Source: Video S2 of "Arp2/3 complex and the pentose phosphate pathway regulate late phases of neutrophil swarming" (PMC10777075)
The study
The authors print circular patches of heat-killed Staphylococcus aureus particles (HKSA) on thin glass coverslips, add primary neutrophils, and film them live by confocal microscopy to follow single cells during swarming and crowding in vitro.

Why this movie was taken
It is part of the basic testing of the adapted chip, using patterns of three diameters (30, 60 and 120 µm). The cells are mouse bone-marrow neutrophils expressing Lifeact-GFP, which labels filamentous actin; its intensity is shown as a 'glow' heatmap (dark red is low, yellow to white is high). Cyan marks the HKSA pattern, with circles indicating its size. No drug treatment is mentioned. The file opens with a title card; the pattern sizes probably follow one after another, with the clock possibly restarting, but this is not stated. The clock is in min:s and reads 60:11 in the last frame, which has a 20 µm scale bar. Frame interval, and whether images are single planes or projections, are not given.

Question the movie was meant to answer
How do neutrophils behave over time at particle patterns of different diameter, and does pattern size make any difference?

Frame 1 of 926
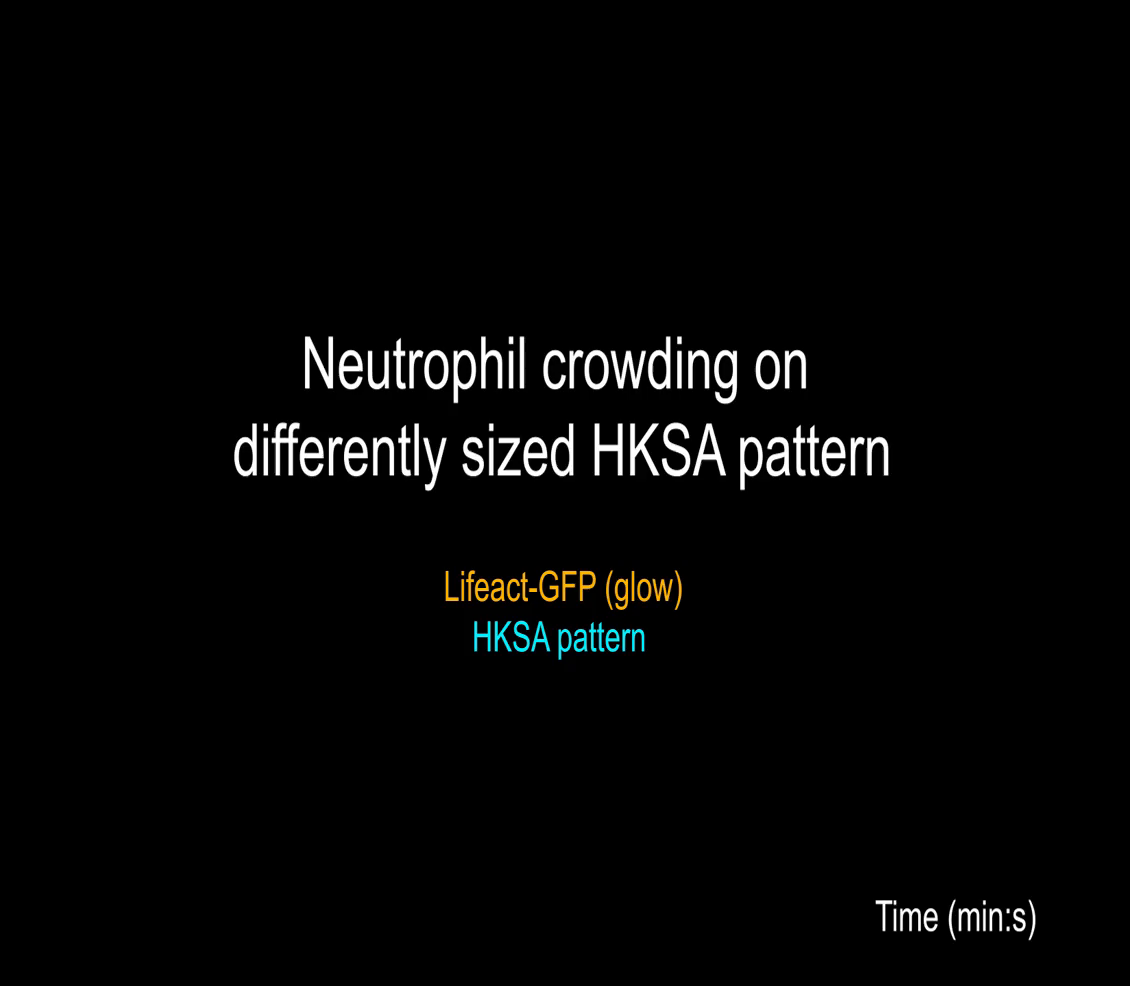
The system is a reduced version of neutrophil swarming: mouse bone-marrow neutrophils on glass meet a printed disc of heat-killed *S. aureus*, which stands in for a focus of infection. The dead bacteria cannot grow or secrete, but their wall components and any bound serum opsonins can still engage pattern-recognition, Fc and complement receptors. In other work, neutrophils that contact such targets polymerise actin into leading-edge protrusions and phagocytic cups, and release LTB4 and chemokines that draw in more neutrophils; receptor desensitisation, notably through GRK2, later helps to limit the swarm. Lifeact-GFP reports filamentous actin, so it should show both where cells are and where they are protruding or engulfing, although cells piled together will also add up their signal.

Discs of 30, 60 and 120 µm change the amount of target and the room for cells, each probably about 10 µm across. A larger disc could recruit more cells and sustain more relay signalling, or simply take longer to fill; crowding at similar density on all sizes would argue that local contact dominates.

Only the title card is shown here, so no neutrophil or bacterial disc is visible yet, and the cells' starting density, shape and actin state remain unknown.

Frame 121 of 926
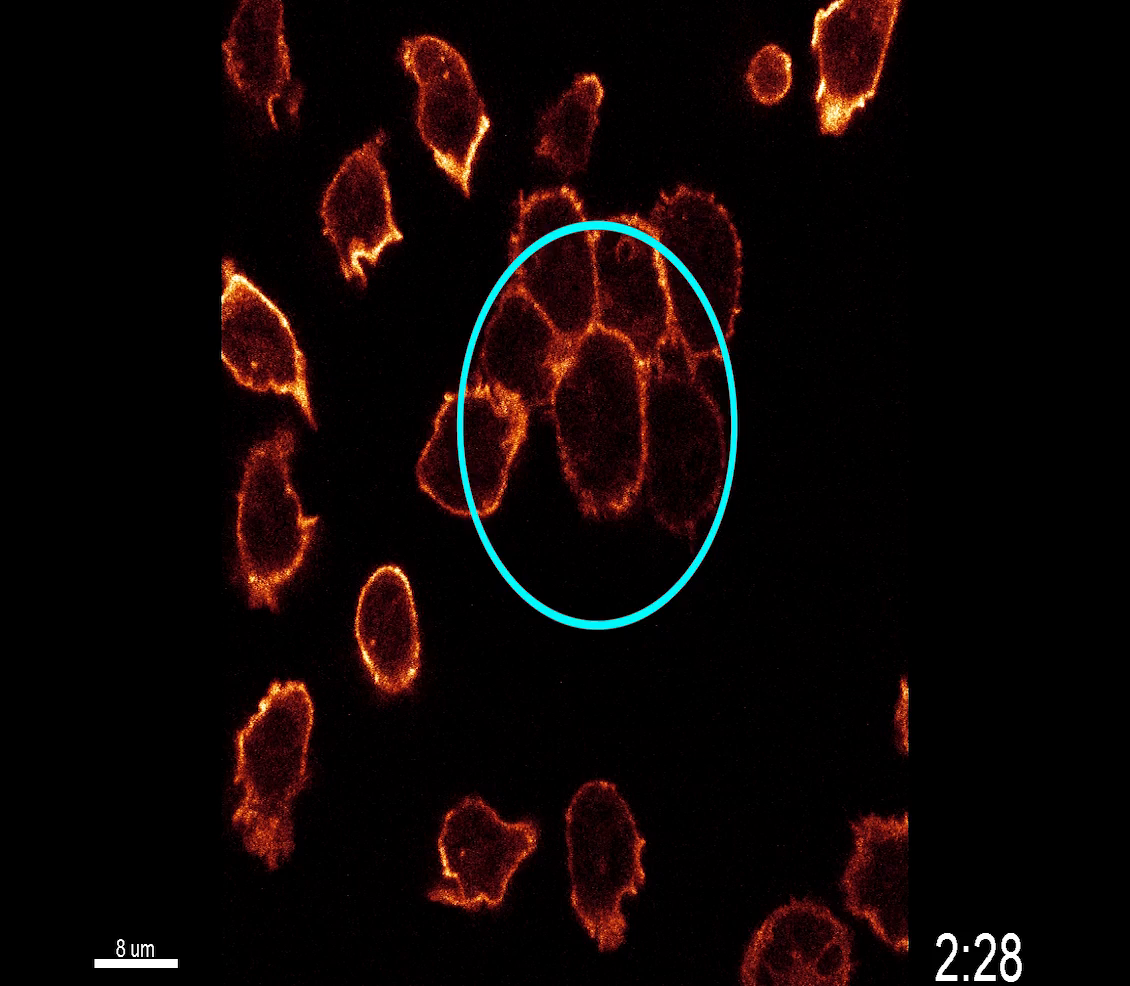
Neutrophils are gathering on the 30 µm disc: about five lie on or across its border at 0:00 and about seven by 2:28, now packed against one another, while roughly the last third of the target is still bare. Cells were already in contact when the clock starts, so first arrival is missed, and two early views cannot separate chemoattractant recruitment from chance encounters held by adhesion to bacterial ligands.

Lifeact-GFP outlines each cell's cortex around a dim interior. Where clustered cells touch, their cortices form shared, straightened borders, so they remain separate cells pressed together; at 0:00 several were still only loosely touching. Neutrophils off the disc carry stronger actin at ruffled or pointed ends, consistent with polarised crawling, although the vertically stretched image exaggerates their elongation. The clustered cells look broader and generally dimmer, perhaps because they are spreading and have lost one dominant front, but focal height or reporter level could also explain this. A small actin ring in one clustered cell may be a phagocytic cup or macropinosome; uptake is not established.

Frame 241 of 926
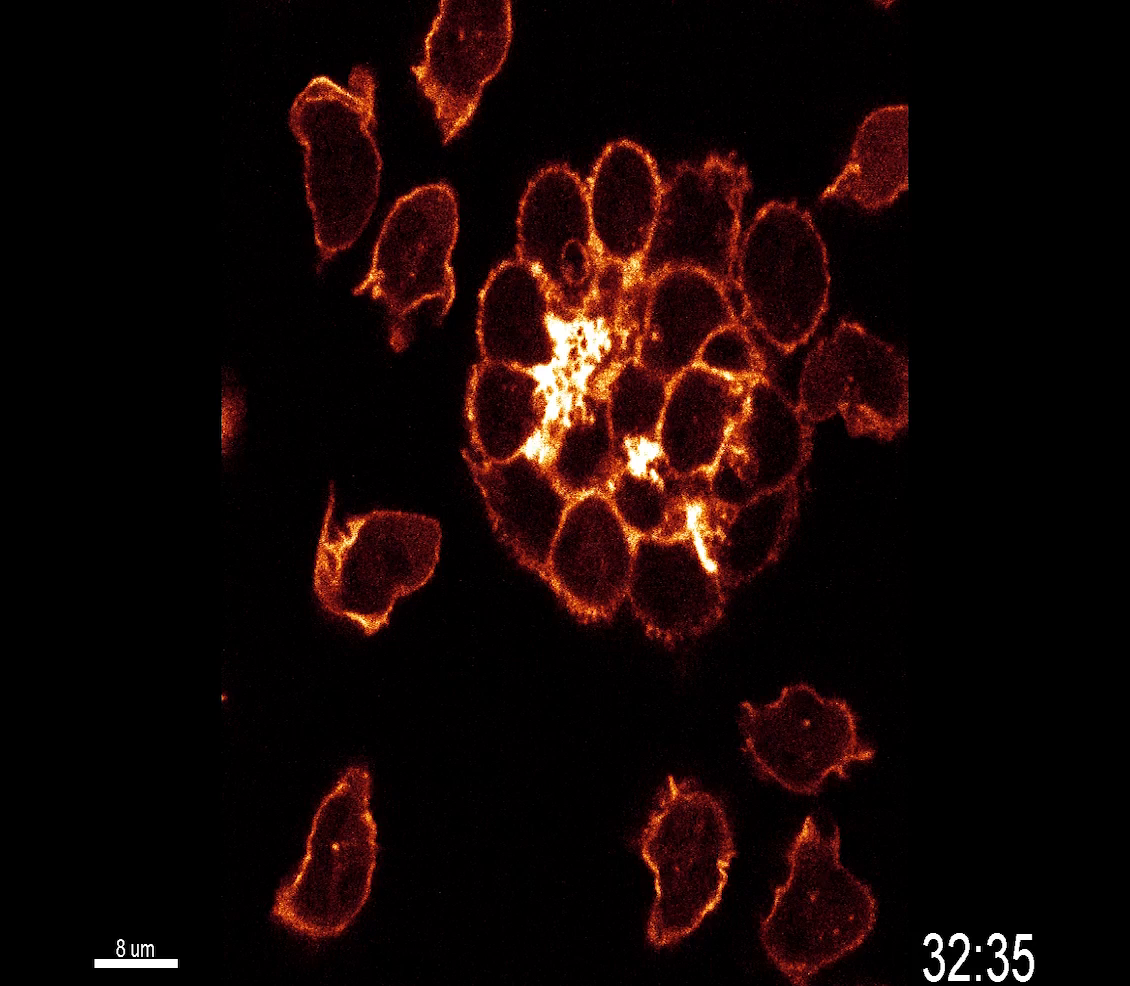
The neutrophils have built a compact, persistent cluster, then concentrated F-actin deep inside it. The group grew from about seven cells to covering most of the disc by 7:29, and to roughly 18-20 cell profiles by about 22 min, overhanging one side of the target. It has gained little since, although free neutrophils still crawl nearby. Selective accumulation now looks more likely than chance contact, but chemotaxis and adhesive trapping remain hard to separate. The plateau could mean the bacteria are covered, or that recruitment signals are fading.

Intense F-actin first appeared at 4:58, at the contact where a newcomer pressed into the upper edge, and had faded to ordinary cortices by 10:00. Contacts brightened again between 17 and 22 min, then became intense deep patches by about 27 min that persist at 32:35, so clustered cells are not uniformly dim. The largest patch is a mesh with small dark holes, perhaps phagocytic cups around bacteria or interlocked protrusions from squeezed cells; overlapping membranes or a dying cell could also contribute. Outer cells keep thin, smooth cortices, so this response is local rather than cluster-wide.

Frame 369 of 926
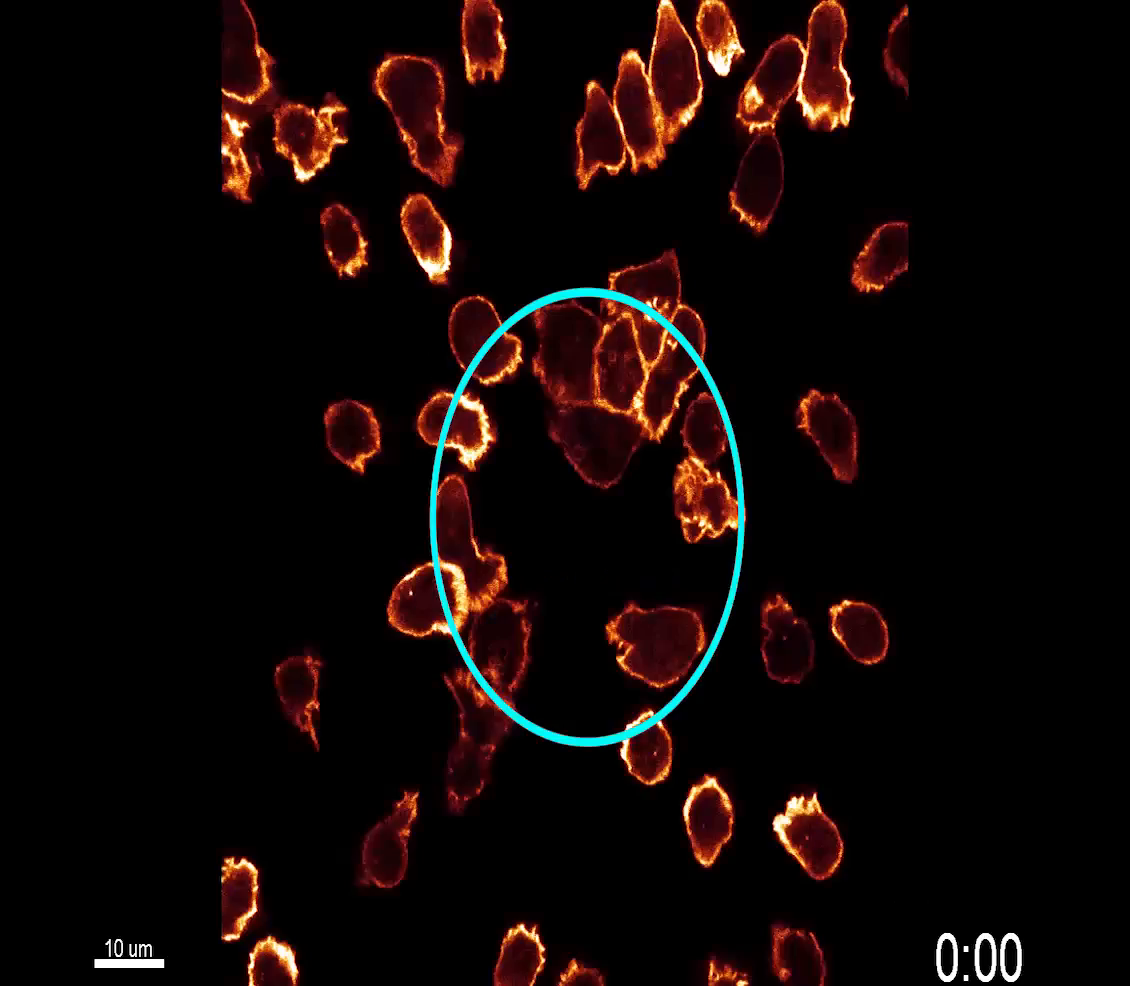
On the 30 µm disc, the neutrophils kept their packed cluster of about 20 cells but took apart most of its deep actin. The mesh still filled the interior at 37:35 and had shrunk to a couple of compact patches by 40:06, one of which stayed in place to the end; a second bright patch appeared on the opposite side by 57:38. Loss of most of the mesh within about two and a half minutes suits a finite bout of phagocytic or squeezing activity better than fixed debris. Free-cell outlines did not enlarge as it went, so a simple rise in focal height is an unlikely explanation, but uptake remains unproven. Free neutrophils passed nearby without visibly enlarging the cluster.

The clock then restarts with different neutrophils on a 60 µm disc. Around the target, many hold their broad, ruffled, actin-rich ends toward it: downward-facing cells above, upward-facing cells below, and others facing in from the sides. This inward polarity strengthens the case for chemotaxis, probably to LTB4, chemokines or bacterial products, over chance trapping. About six broader, dimmer cells already crowd one edge while the centre is bare, so filling seems to start from the rim, and 0:00 is not first contact.

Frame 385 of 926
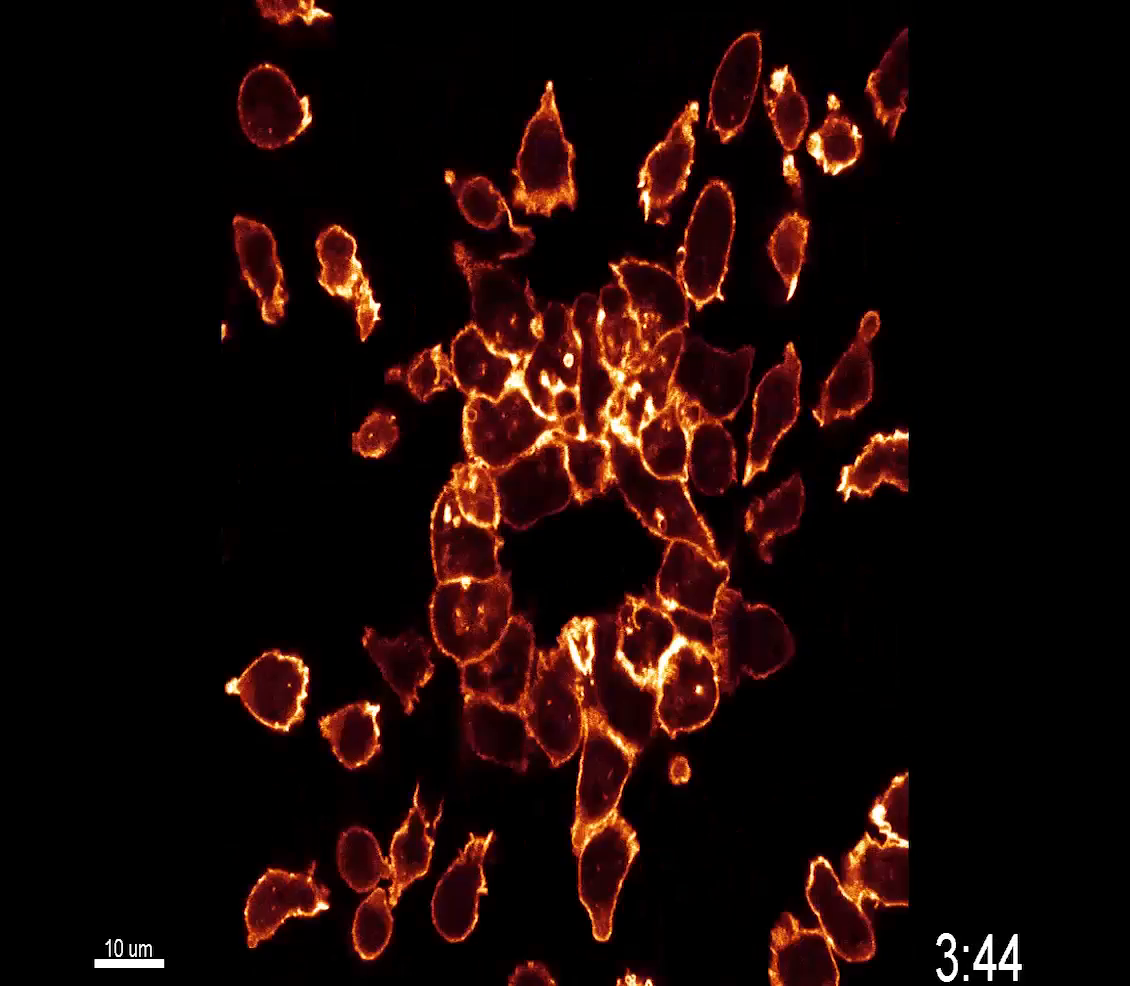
The neutrophils have poured onto the 60 µm disc from all sides and closed a nearly continuous ring around a shrinking bare centre, rising from about 15 cells to roughly 30 in under four minutes. Three neighbours reached the upper border front-first at 1:13, tapered rears outward, and were packed into the cluster by 2:29, while others queue head-to-tail below. This directed entry favours chemotaxis, followed by adhesive arrest on the bacteria. First arrivals probably stop near the rim, where they obstruct later ones. Ring cells facing the gap now have smooth, thin cortices, so their ruffled fronts have quietened even though uncovered target seems to remain.

F-actin rose sharply at contacts in the densest, earliest-filled sector by 2:29, just as newcomers wedged in, then resolved into patches and small rings by 3:44. Squeezing, phagocytic cups or overlapping membranes could each explain this. The 30 µm disc showed a smaller flare of the same kind at 4:58, at a single newcomer contact, so wedging in may trigger it whatever the target size; here many contacts respond together, and unknown first-contact times prevent attributing that to size.

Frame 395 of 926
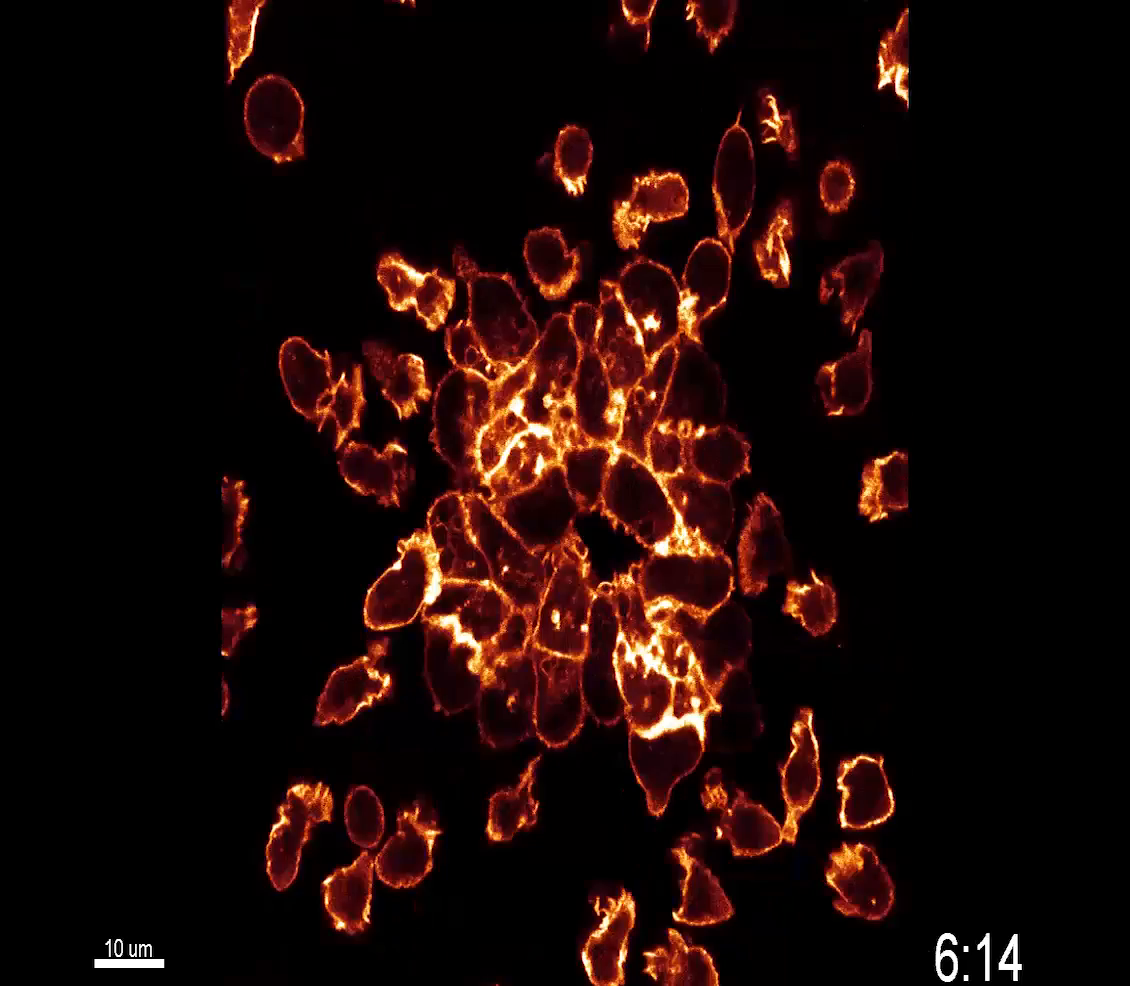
The neutrophils have nearly closed the ring over the 60 µm disc by moving inward. The bare centre, over 20 µm wide at 3:44, shrank to roughly 10 µm by 4:59 and to a small slit by 6:14, while the cluster's outer edge barely expanded. Cells bordering the gap raised short actin-rich spikes at 4:59 and now meet across it. This corrects my view that they had come to rest at the rim: their smooth inner cortices marked at most a pause. Crawling toward exposed bacteria and pushing from behind could both contribute.

Recruitment continues: newcomers at the lower and left borders press bright, broad fronts into the cluster, with smooth, dim rears outside. F-actin flared among the upper-left cells at 4:59, then split into thinner arcs and patches, while the lower cells' bright arc became a mesh. Such remodelling within about a minute suits active squeezing or engulfment better than debris, but no uptake is resolved.

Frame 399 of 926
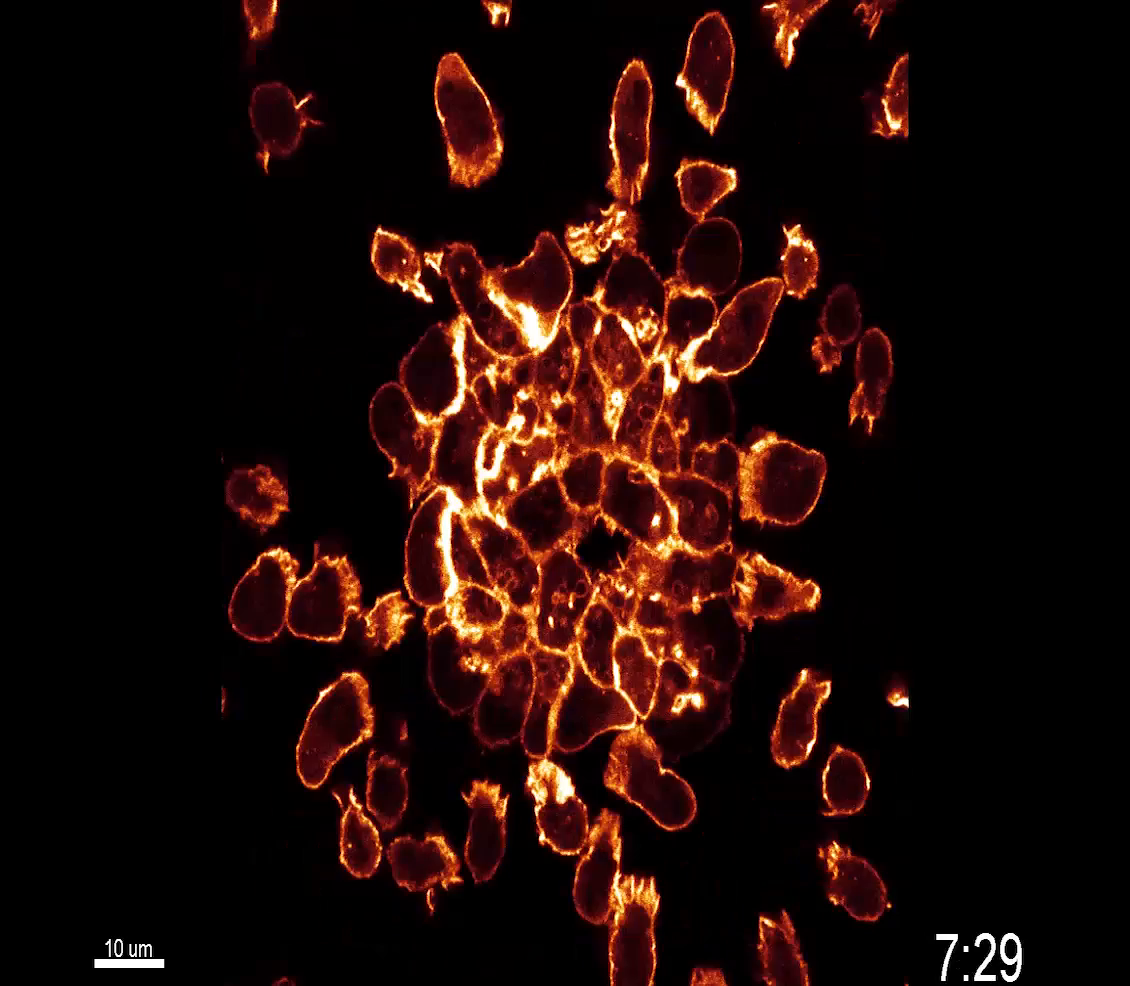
The swarm now grows mainly by adding neutrophils to its outside, while closure of the bare centre has slowed to a slight narrowing between 6:14 and 7:29. Newcomers have joined the upper and left margins, widening the cluster, and more approach from several sides with ruffled, actin-rich fronts facing it. Directional cues therefore still reach cells outside the ring, though their identity is unseen.

Arriving cells concentrate F-actin where they meet the pack, as thick arcs on the left and bright wedges above, while their free rears stay smooth and thin. The left-hand cell that was front-first at 6:14 is probably the one now flattened along the border. This links many flares to arriving fronts pressing on neighbours, though bacterial contact could add to them. Meanwhile the lower cells' bright mesh has mostly dispersed, showing again that each flare is brief and local. Tiny actin rings inside packed cells could be phagosomes or macropinosomes; their contents are not visible.

